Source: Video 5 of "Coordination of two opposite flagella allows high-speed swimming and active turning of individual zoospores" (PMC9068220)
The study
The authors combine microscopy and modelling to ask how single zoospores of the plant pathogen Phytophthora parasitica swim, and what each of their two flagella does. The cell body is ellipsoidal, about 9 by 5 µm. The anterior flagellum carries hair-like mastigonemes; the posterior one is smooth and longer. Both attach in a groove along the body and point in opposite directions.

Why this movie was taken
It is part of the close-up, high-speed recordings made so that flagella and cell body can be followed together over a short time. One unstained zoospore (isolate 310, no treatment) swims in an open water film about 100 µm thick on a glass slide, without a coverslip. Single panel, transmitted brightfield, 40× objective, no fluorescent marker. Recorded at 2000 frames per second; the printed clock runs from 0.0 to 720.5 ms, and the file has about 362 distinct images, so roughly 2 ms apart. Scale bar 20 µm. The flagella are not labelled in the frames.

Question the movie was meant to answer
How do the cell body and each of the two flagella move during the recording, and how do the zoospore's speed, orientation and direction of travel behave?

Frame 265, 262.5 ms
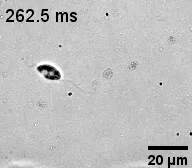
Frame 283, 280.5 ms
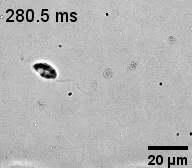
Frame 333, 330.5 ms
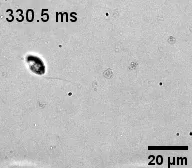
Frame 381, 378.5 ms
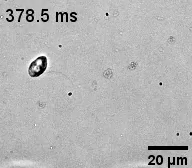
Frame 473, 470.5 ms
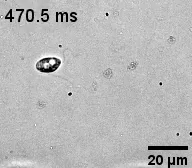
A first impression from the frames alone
The anterior flagellum appears to change from a travelling wave to slow oar-like strokes that turn the cell in steps with recoil. Frames: the cell rotates in separate pushes (about 35°, 45°, 28°, then 20°), with recoils of about 10° between some of them, while its centre hardly moves. A hook or curl appears at the flank on the outside of the turn during pushes (356 to 370 and 384 to 396 ms) and arches over the front from 408 ms. The push spacing shortens from about 25 to about 15 ms as the normal wave returns. At low Reynolds number the recoil must be an opposing stroke, so this looks like a power and recovery cycle. One axoneme producing both a wave and a cilium-like stroke would be a real change of gait.

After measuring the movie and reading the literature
Front flagellum turns the cell by oar-like strokes
In one sharp turn the zoospore rotates in a few shrinking pushes with small recoils while its front flagellum stands out on one side, which the source paper already describes as a switch from a wave to power and recovery strokes.

The main gap comes first: in this movie the anterior flagellum cannot be traced through a whole stroke in the first three pushes, so a complete power and recovery cycle is inferred here, not seen. A resistive-force comparison was not made.

What is seen is one zoospore reversing its heading almost on the spot. Body angle, tracked with two thresholds, shows five pushes of about 58, 51, 29, 20 and 10 degrees from frame 325, with recoils of roughly 2, 8, 11, 5 and 6 degrees; the first recoil is within error. Push ends are 26, 24, 22 and 20 ms apart and later cycles 12-14 ms. The centre moves only 1.5-2 um net in each half of the turn.

A hook or arch stands on the outer flank in four of the five pushes, while the posterior flagellum lies as a smooth arc. It passes a dark threshold in 11 of 30 frames on that side, in none on the inner side, and in none of 75 straight-run frames. That window was chosen after looking, and a wider one was not specific. In push 2 the hook stays nearly still in the lab frame while the body turns past it, as an oar would; its signal follows rotation rate only weakly.

One argument of the reader does not hold. The cell wobbles at 75-77 Hz in ordinary swimming, so recoil does not by itself demonstrate a recovery stroke. The turn differs by being slower and strongly one-sided. A biased, slowed travelling wave remains a rival that these pixels cannot exclude.

Slow, stepwise rotation occurs in three of three turns (Videos 4, 5, 6), with 20-30 ms cycles falling back to about 12-17 ms. In Video 4 the body is nearly end-on during the main rotation and the anterior flagellum is lost, so only later steps count. The fall in period is graded but not monotonic everywhere.

The source paper reports the finding outright: the anterior flagellum changes from a sinusoidal wave to stroke-like beating, three strokes are marked on this cell's trajectory, the lower frequency is in the caption of Figure 4, and Figure 4E and Video 6 show the strokes. Other figures opened show no turning strokes. Outside it, Leishmania makes a comparable switch, each slow stroke reorienting the cell by about 30 degrees.

What is left is small: push-by-push numbers, and a graded return of the beat period in three turns, whose cause is untested. The finding is sound but already published, so interest is low.

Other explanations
1. A biased travelling wave: ordinary base-to-tip wave with added curvature, larger amplitude and lower frequency, not a separate ciliary mode. About 35-40%, overlapping with the main reading because they differ in degree. For: graded return of the period in 3 of 3 turns; arches at 411-443 look like bends of a large wave; the ordinary run already wobbles at 75-77 Hz, SD 1.4-1.7 deg, so recoil alone proves no recovery stroke. Against: abrupt onset at frame 325 and almost no recoil after push 1.
2. The posterior flagellum drives the turn, about 3%. Against: no wave on it from about frame 331-341; it stays a smooth arc.
3. Tracking or splice artefact, about 1%. Against: two thresholds agree, no duplicate images, slow stepping in two other movies.
4. Out-of-plane tilt makes the step shape, about 10% here. The body shortens only from about 30 to 27.5 px. In Video 4 it is a serious limit: the body is nearly round at 717-760 ms, so the first large rotation there is not a reliable angle.

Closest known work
PMC9068220 (opened): same cell, same turn, same claim. Left over: push-by-push numbers and the graded period.
PMC5110981 (passages opened): nearest outside the source. Leishmania switches its flagellar wave to a slow ciliary stroke at about one fifth of the frequency, each beat reorienting the cell by about 30 deg without translation. Same kind of gait change and step; differs in having one smooth flagellum, reversed wave direction, and being largely demembranated cells.
PMC11554144 (passages opened): Phytophthora run-and-tumble by high-speed camera; the passages read describe no anterior strokes.
PMC7595685 (abstract opening only): Leishmania symmetric beat to swim, asymmetric beat to rotate.
PMC11621555 (abstract opening only): Chlamydomonas CAV2 regulates the switch of ciliary beat pattern.

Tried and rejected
First lab tracker locked on to the printed clock and scale bar; redone with a mask.
Wide flank-darkness threshold (30-100 deg): rejected, early straight-run frames exceed it. A narrower outer-versus-inner test (20-45 deg) was then run, with frames 160-310 as control; the window was chosen after seeing the kymograph, and frames 1-150 were not in that control.
Lagged correlation of flank signal with rotation rate: too few cycles and weak, not proof of phase locking.
'Recoil implies a recovery stroke': rejected as proof, since the ordinary run wobbles too.
Rate peaks in Video 6: too noisy to use (gaps of 3-22 ms); push ends used instead.
Flagellum in Video 4: looked for in a montage, lost during the turn.

